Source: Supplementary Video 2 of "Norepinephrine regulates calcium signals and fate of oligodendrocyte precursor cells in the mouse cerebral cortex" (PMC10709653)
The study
The authors image calcium in OPCs through a cranial window over the somatosensory (S1) cortex of awake adult mice, and follow whether the cells divide or differentiate. The mouse is head-fixed but can move an air-floated cage (Mobile HomeCage), so its speed is tracked.

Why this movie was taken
It shows a pair of daughter cells from a recently divided OPC in an NG2-GC6f;tdT mouse, without drug treatment. Top left: two-photon GCaMP6f, a cytosolic calcium sensor, pseudocoloured (brighter when calcium rises). Top right: tdTomato, a calcium-independent marker of cell shape, shown as a fixed time-averaged image; coloured patches laid over it mark calcium microdomains (CaMs, small active regions) of cell #1 (red) and cell #2 (green). Bottom: mouse speed (mm/s, white) and number of simultaneously active CaMs in cell #1 (red) and cell #2 (green), against time. The printed clock runs from 0 to about 588 s; acquisition was probably about 5 frames/s (the paper's default). Scale bar 10 µm.

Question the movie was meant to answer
Where and when does calcium change in each daughter cell, and is there any relation to the mouse's locomotion?

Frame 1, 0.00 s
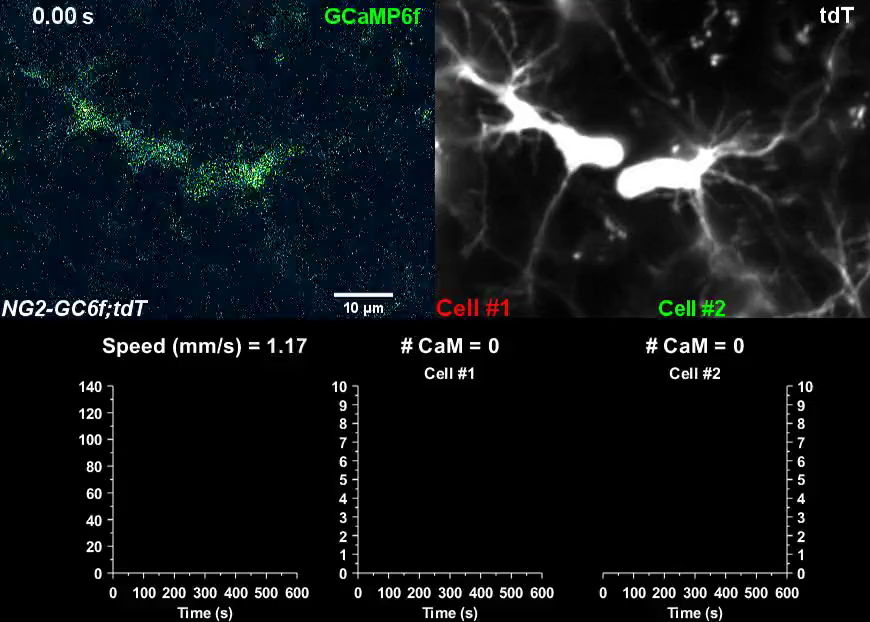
Two sister OPCs, recently born from one division, lie almost end to end in S1 cortex. tdTomato shows elongated cell bodies separated by a very narrow gap, with most branches extending away from the sibling. Cell #1 has a thick main process that splits into finer branches, while cell #2 sends a spray of thin processes from its far pole. OPCs keep dividing or differentiating into oligodendrocytes in the adult, and their processes sample the surrounding neuropil. From other work, they receive glutamatergic synapses and respond to neuromodulators such as norepinephrine, which rises with arousal and locomotion. Receptors and channels can raise cytosolic calcium by entry or store release, and thin processes probably help confine such rises to microdomains. The recording asks where these occur in each sister, whether the two act together, and whether running engages them.

At the start both cells are at rest. GCaMP6f gives only weak, grainy signal in the cell bodies and thick proximal processes, and neither cell has an active microdomain (count 0). The slightly brighter spots there probably reflect greater cytoplasmic volume and sensor content rather than local calcium release. Fine branches are too dim to judge their resting calcium. The mouse is nearly still at 1.17 mm/s, so this is a low-locomotion baseline.

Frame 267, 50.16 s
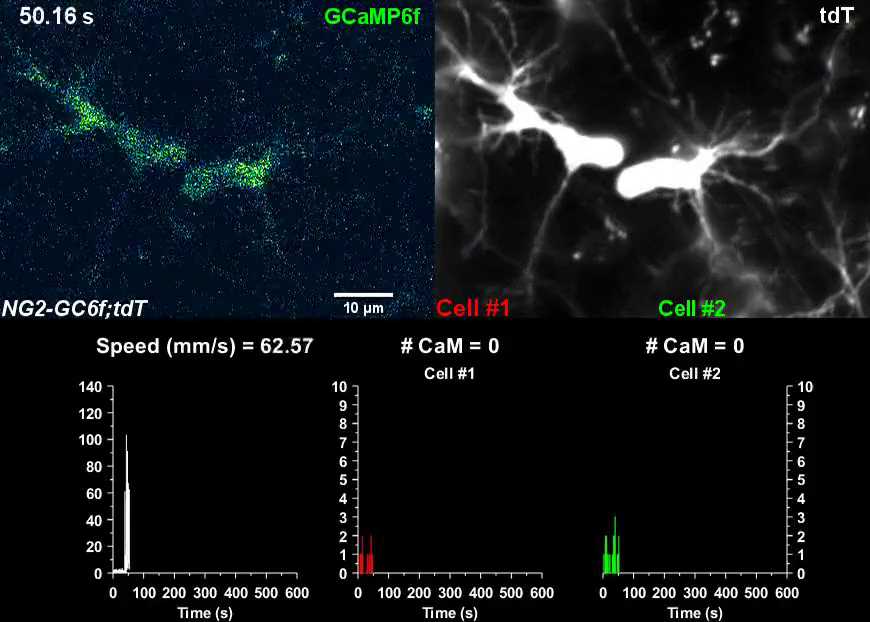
Both sisters begin producing brief, local calcium rises while the mouse is still almost motionless, so these microdomains do not require running. At 7.98 s each cell has one active site: cell #1's lies on a fine branch far from its soma, and the one assigned to cell #2 is a tiny distant spot. Cell #1 uses another fine distal branch at 34.20 s, while neither soma shows a clear GCaMP6f rise. Such small, separate events suggest calcium entry or store release that is buffered and pumped out before it spreads. Synaptic input or spontaneous channel opening could trigger them.

The mouse then starts to run, reaching about 103 mm/s by 42.18 s. Around that time the counts peak at 2 in cell #1 and 3 in cell #2. Arousal-linked norepinephrine might contribute, but both cells had already reached 2 at rest, and both are at 0 at 50.16 s despite a speed of 62.57 mm/s. One bout therefore leaves the link unresolved.

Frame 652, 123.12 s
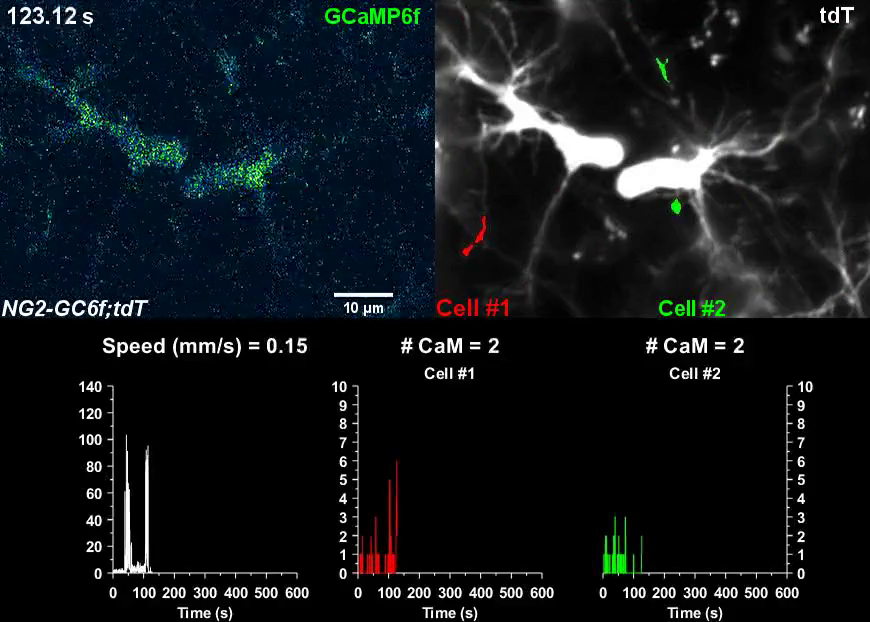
Cell #1 shifts from isolated events to short bursts in which several branches are active at once, while cell #2 becomes quieter. Cell #1 first reaches 3 microdomains at 54.72 s, in a pause near the end of the first run, on fine branches of its upper arbor. It reaches 5 at 99.18 s on the same arbor, then a new peak of 6 just before 123.12 s. In that last burst two sets of distal sites nearly 40 µm apart are active together, and the upper ones switch off first, leaving a stretch of about 7 µm on one distal branch. Neither soma flares, so diffusion through the cell is an unlikely link; a shared input or separate local triggers are likelier. Cell #2 last reached 3 near 70 s and then nearly fell silent. Its two sites at 123.12 s lie beside the soma and on a remote process, where GCaMP6f clearly brightens on the remote one.

The two largest bursts occur at low speed: one starts about 3 s before the second run (about 95 mm/s), the other about 10 s after the mouse has stopped. Movement itself need not coincide with a burst, though arousal before running or slow neuromodulation after it could contribute. The late activity in both sisters hints at a shared input, but their unequal counts suggest each cell also responds to its own local conditions.

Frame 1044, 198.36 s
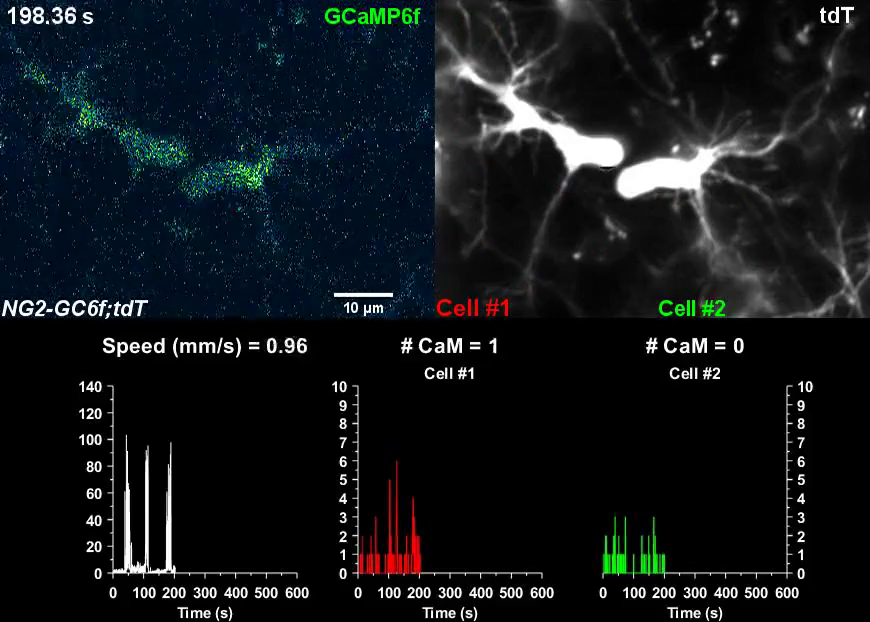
The sisters now take turns: cell #2 is active first, then cell #1, which weakens my earlier hint of a shared input. While the mouse is still, cell #2 reuses single sites and reaches 3 microdomains at 160.74 s. These lie along fine processes far from its soma, where GCaMP6f brightens locally while cell #1 reads 0. By 173.28 s the pattern has flipped, with cell #1 at 3 and cell #2 at 0. One of cell #1's sites is the distal branch that was active at 123.12 s; here it is active repeatedly for about 9 s (169.9–179.0 s), so it may be a hotspot with clustered receptors, channels or calcium stores, or a busy synaptic neighbour.

Cell #1's burst, peaking at 4, begins as the third run begins (up to about 98 mm/s) and stays intense through about 180 s. It recruits the upper arbor as well and, at 175.56 s, a site where a process leaves the soma, so it is the clearest overlap of activity with running so far. Even so, both cells read 0 at 185.82 s, just after the fastest running, and cell #1 resumes with scattered sites afterwards. Arousal could favour cell #1's activity, but one overlap could be chance. Neither soma shows a clear flare.

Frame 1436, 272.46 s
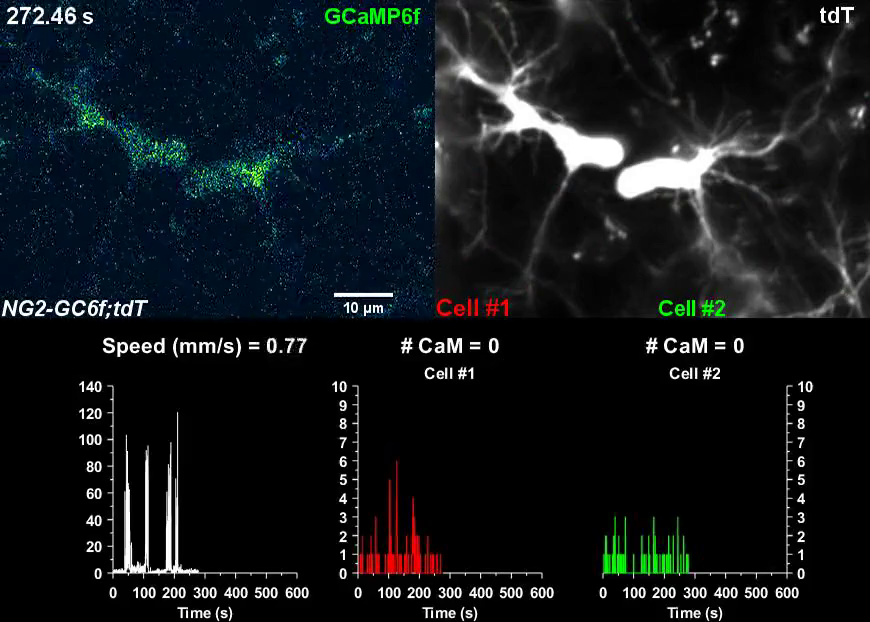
Both sisters settle into sparse, mostly single-site calcium activity, and the fastest run so far does not trigger a burst in cell #1. That run is brief, reaching about 120 mm/s and ending by 210.90 s, when both counts are 0. Cell #1 then reaches only 2 microdomains, near 222 s, which weakens my suggestion that arousal favours its bursts. Cell #2 reaches 2 around the run and again at 223.44 s, then 3 near 238 s, about 30 s after the mouse stopped. A slow neuromodulatory tail could contribute, but cell #2 made equally large bursts earlier at rest, so locally generated or synaptically driven events are a simpler reading.

At 223.44 s cell #2's marked sites are tiny and away from its soma. GCaMP6f in both cell bodies stays near baseline, with the brighter pole of cell #2 persisting even at count 0, so the sisters keep these calcium rises local.

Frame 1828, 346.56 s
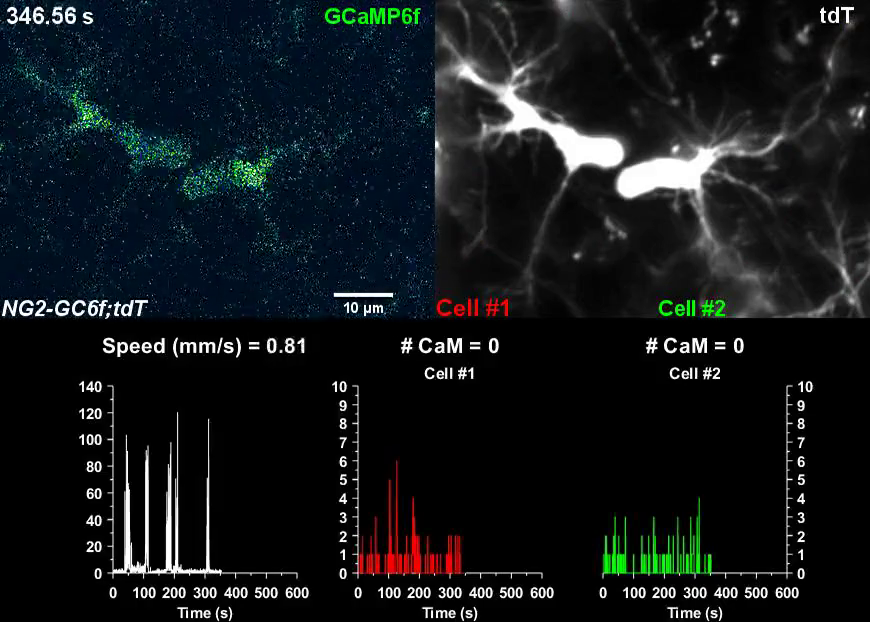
Cell #2 becomes the busier sister, and one segment of its long process holds calcium up for almost a minute. A stretch of roughly 7 µm, more than 10 µm from the soma, brightens in GCaMP6f from just before this interval (about 268 s), stays about 20–40% above its earlier displayed level, and fades by about 326 s; the segments on either side do not rise with it. It is marked as a microdomain only at about 279–290 s, so the counts miss most of this slow signal. It begins at rest, about 30 s before the fifth run (up to about 115 mm/s, near 305 s), and outlasts it. Sustained entry or store release, from persistent local input or a store-rich patch, could hold calcium up here; a slight focus shift may exaggerate the rise.

Cell #2 reaches 3 microdomains by 285.00 s at rest, and its highest count, 4, near 307 s as the run ends, adding distal sites on another process; by 310.08 s the count is 0. Arousal might have added to ongoing activity, but cell #2 was nearly silent around the second run, so any effect is inconsistent or depends on the cell's state.

Cell #1 does not join that peak. At 297.54 s it shows a stretch of about 4 µm on an upper fine branch and a tiny spot farther out, while cell #2 reads 0. After the run it reaches 2 at 319.20 s, on its reused distal branch and the adjoining patch. That asymmetry favours local triggers over one shared drive. Both sisters read 0 at 346.56 s, with no somatic flare; both cells dim together at 302.10 s as focus shifts, so some events near the run may be hidden.

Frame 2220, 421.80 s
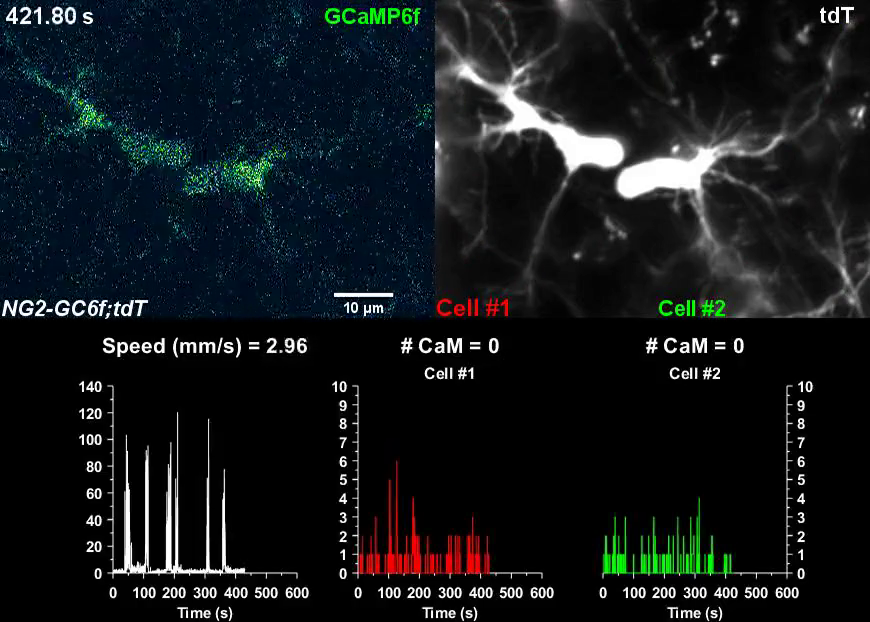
Cell #1 becomes the busier sister again as cell #2 falls silent, so the two keep trading dominance. Cell #2 is active first, reaching 2 microdomains at 347.70 s, about 3 s before the sixth run (about 78 mm/s, over by 359.10 s), on a remote process it has used before. It stops at about 351 s, within the first seconds of running, and stays quiet for about 40 s before the same remote process becomes active again near 392 s.

Cell #1 does the opposite. It reaches 2 at 351.12 s as the run begins, and at 353.40 s a broad patch of about 7 µm on a proximal side branch is active, closer to the soma than its usual sites. It peaks at 3 near 366 s, about 7 s after the run, mainly at the end of the process descending from its soma, and keeps firing at scattered sites until about 390 s. At 385.32 s these include its reused distal branch.

Cell #1's prolonged activity fits running-linked drive followed by slow neuromodulator signalling through store release, but comparable counts have occurred without a run. Cell #2's silence through the same run suggests that any arousal signal is gated by each cell's local inputs, receptors or store filling. GCaMP6f in both somata shows no cell-wide rise.

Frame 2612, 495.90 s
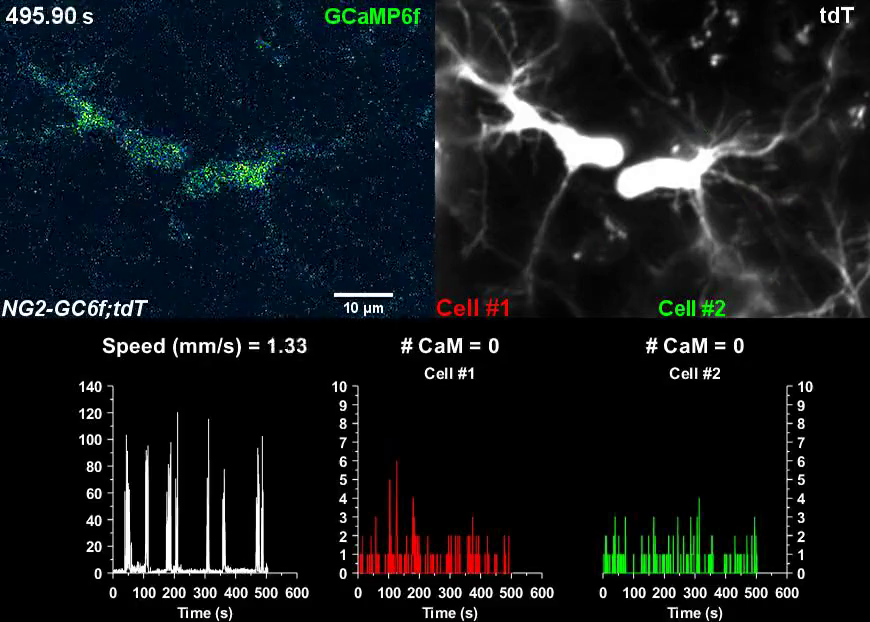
Both sisters stay mostly at sparse single-site activity until a closely spaced pair of runs, and then alternate around them. Cell #2 reaches 2 microdomains during the seventh run (about 93 mm/s), near 462 s, and cell #1 reaches 2 as that run ends, near 469 s. At 471.96 s cell #1 has a large active patch at the base of its upper arbor, one of its few proximal sites. Cell #2 is back at 2 at 476.52 s, as the eighth run (about 102 mm/s) begins, on the outer end of a process it has used before.

Cell #1 again reaches 2 at 483.36 s, just after the eighth run. One site is near the end of the fine process descending from its soma, roughly 20 µm away, and the other is a tiny spot beside its opposite arbor. Such separation makes diffusion between them unlikely, so each was probably triggered locally or by input reaching both branches. Cell #2 reads 0 at that moment, reaches 3 at 485.64 s and 2 at 490.20 s, and is at 0 by 495.90 s.

The delay after running would fit slow norepinephrine signalling that raises the chance of local events, but both cells have matched these counts at rest. At 473.10 s the end of cell #2's soma facing its sibling brightens briefly. Both cells had dimmed together at 469.68 s, and cell #1's soma is slightly dim at 473.10 s, so a focus shift is more likely than a somatic calcium flare.

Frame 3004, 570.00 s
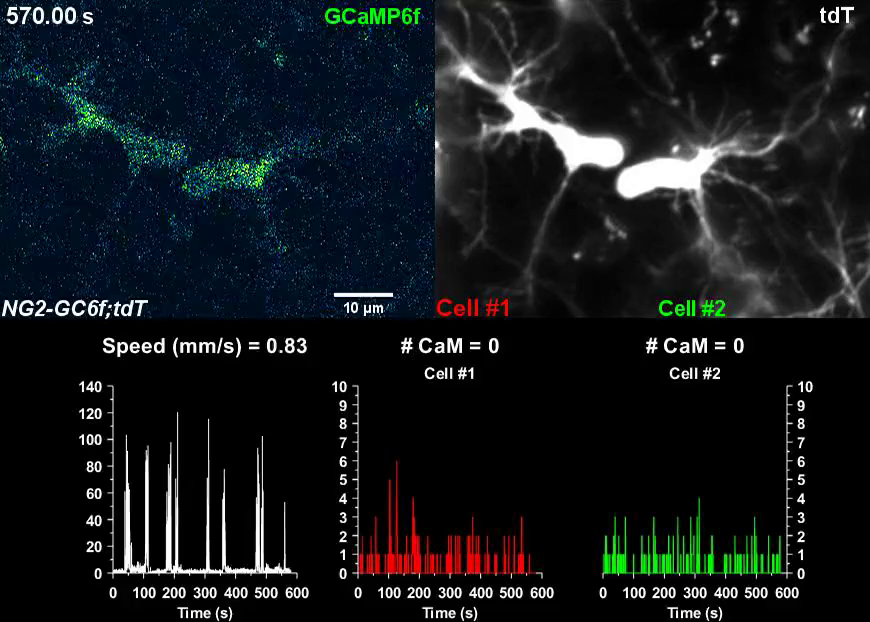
Cell #1 makes its largest response since about 366 s while the mouse rests, reaching 3 microdomains at 524.40 s, more than 40 s after the last strong run and well before the next. Most of that burst is a stretch of about 7 µm along one fine upper branch, with a tiny spot beside the opposite side of the arbor. Earlier, near 500 s, cell #1 had also reused its distal hotspot branch together with an upper branch. Cell #2 reaches 2 only about 6 s after cell #1's peak, near 531 s, on a remote process that it has used before, so the two do not peak together and a shared input need not be invoked.

The ninth run, near 550 s, is the weakest so far (about 53 mm/s). Cell #1 adds only a single site at its start and then goes quiet, while cell #2 reaches 2 again at 566.58 s, when the mouse is nearly still, on the same outer process used near the eighth run. Locomotion is thus neither necessary nor sufficient for these events; any noradrenergic effect is probably modest and dependent on each cell's state.

Both sisters return repeatedly to sites they used earlier, which points to fixed local hotspots. Neither soma shows a calcium flare, consistent with local events that do not recruit the whole cell.

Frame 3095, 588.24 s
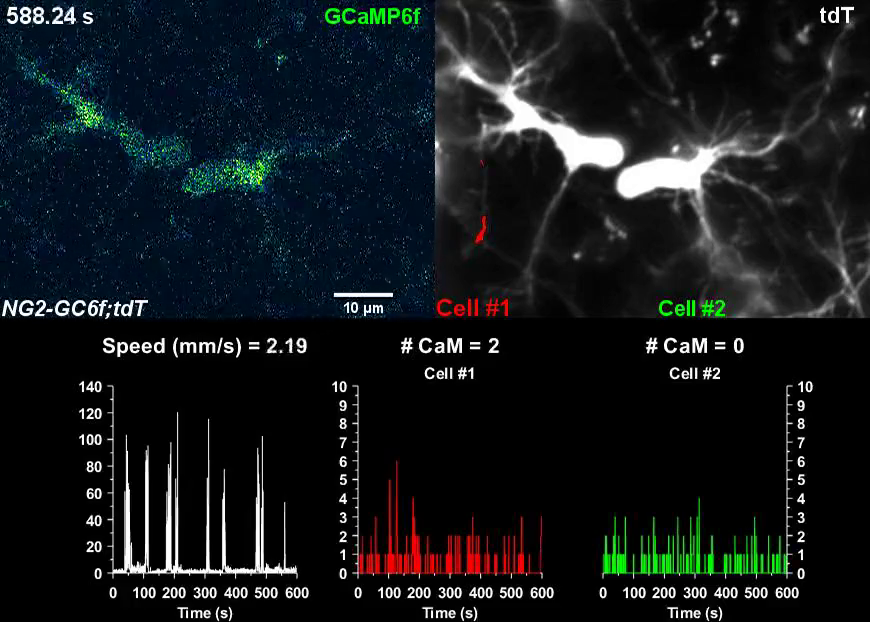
Cell #1 ends the recording with a resting burst on its reused distal branch, while cell #2 contributes only single, separate events. Cell #1 has been quiet for about 35 s when, at 584.82 s, a stretch of roughly 5 µm of that process becomes active, with GCaMP6f lighting the branch. By 585.96 s the adjoining distal patch has joined, so about 7 µm is active, and by 588.24 s that patch is off and a tiny site appears about 9 µm back along the process. The count briefly touches 3 near the end.

Neighbouring patches joining within about a second could reflect a shared local input or calcium release recruiting the next patch; the distant tiny site leaves a continuous wave unproven. The mouse stays below about 5 mm/s, and the burst starts more than 30 s after the last run, so this again needs no concurrent locomotion.

Cell #2 uses the outer part of one process at 580.26–581.40 s and a tiny site at 585.96 s, the latter overlapping cell #1's burst but on its own arbor. Neither soma flares. Over the whole recording the sisters behave as largely independent cells with branch-level calcium signals; cell #1 tends to be somewhat busier around runs, a weak link that one pair cannot separate from chance.

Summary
Two sister OPCs sample cortical neuropil through fine processes. From other work, thin NG2-cell dendrites can act as separate compartments that generate local calcium transients (PMC5052029), and some synapses pass to daughter cells at division (PMC3747365). Here GCaMP6f reports mostly brief rises confined to small stretches of branch, probably local entry or store release that does not spread. One exception was slow: about 7 µm of cell #2's long process stayed raised from about 268 to 326 s. Neither soma showed a convincing calcium flare.

Both cells produced isolated events at rest within the first 8 s. Cell #1 showed the strongest bursts: 5 simultaneous microdomains at 99.18 s, 6 just before 123.12 s, and 4 during the third run (about 175 s). Thereafter it never exceeded 3. Cell #2 was nearly silent between about 71 and 120 s and again between 351 and 392 s, and peaked at 4 near 307 s as the fifth run ended. The sisters often traded dominance, and cell #1 ended with a resting burst on its reused distal branch (584.82–588.24 s).

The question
The movie answers this partly. Where: mainly in small patches of fine branches, many used repeatedly, with a few near the soma or on proximal branches (123.12, 175.56, 353.40, 471.96 s). When: intermittently and not together; the two counts are essentially uncorrelated.

Locomotion is not required, since events occur at rest (7.98, 524.40, 584.82 s), nor sufficient, since both cells read 0 while the mouse ran at 62.57 mm/s (50.16 s). A weak relation remains. Cell #1 averaged about 0.5 active microdomains per sampled moment during runs and 0.26 outside them, borderline when the trace is shifted in time; cell #2's difference (0.31 against 0.21) is within chance. Every count above 3 also falls within about 15 s of a run, sometimes before it. Brief focus shifts near runs (302.10, 469.68 s) may hide events. By contrast, an OPC not described as newly divided, filmed in the same study, reached about 35 active microdomains, with activity peaking some 10–15 s after running. This pair's coupling is therefore much weaker than in that cell. Noradrenergic fibres in another mouse of the study were also active with little running, so speed is an imperfect proxy for norepinephrine.

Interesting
First, cell #1 returned to one distal branch in at least nine episodes (near 7, 40, 94, 123, 175, 315, 385, 500 and 586 s), both with and without running. It may hold clustered receptors or stores, or contact a busy axon. The reuse is clear and its cause is not. Image neighbouring axons, or block glutamate receptors.

Second, the slow rise in cell #2's process started about 30 s before the fifth run and was largely missed by the microdomain counts. Persistent local input or sustained store-linked entry could explain it; a focus shift may contribute. Confidence is moderate. Record tdTomato in every frame to correct for focus, then block entry or release.

Third, cell #1's large bursts disappear after about 200 s although running continues. This could be habituation, store depletion, lower arousal or chance. Simple bleaching fits poorly, because cell #2's GCaMP6f signal rises slightly over the recording, though slow focus drift remains possible. Confidence is low. Track pupil size and evoke repeated noradrenergic release.

Fourth, the sisters' activity is mismatched despite shared birth and adjacent somata. Unequal inheritance of synapses, different local inputs or early divergence in receptors or fate could explain it. Compare many sister pairs with unrelated neighbours, then follow each cell's fate.

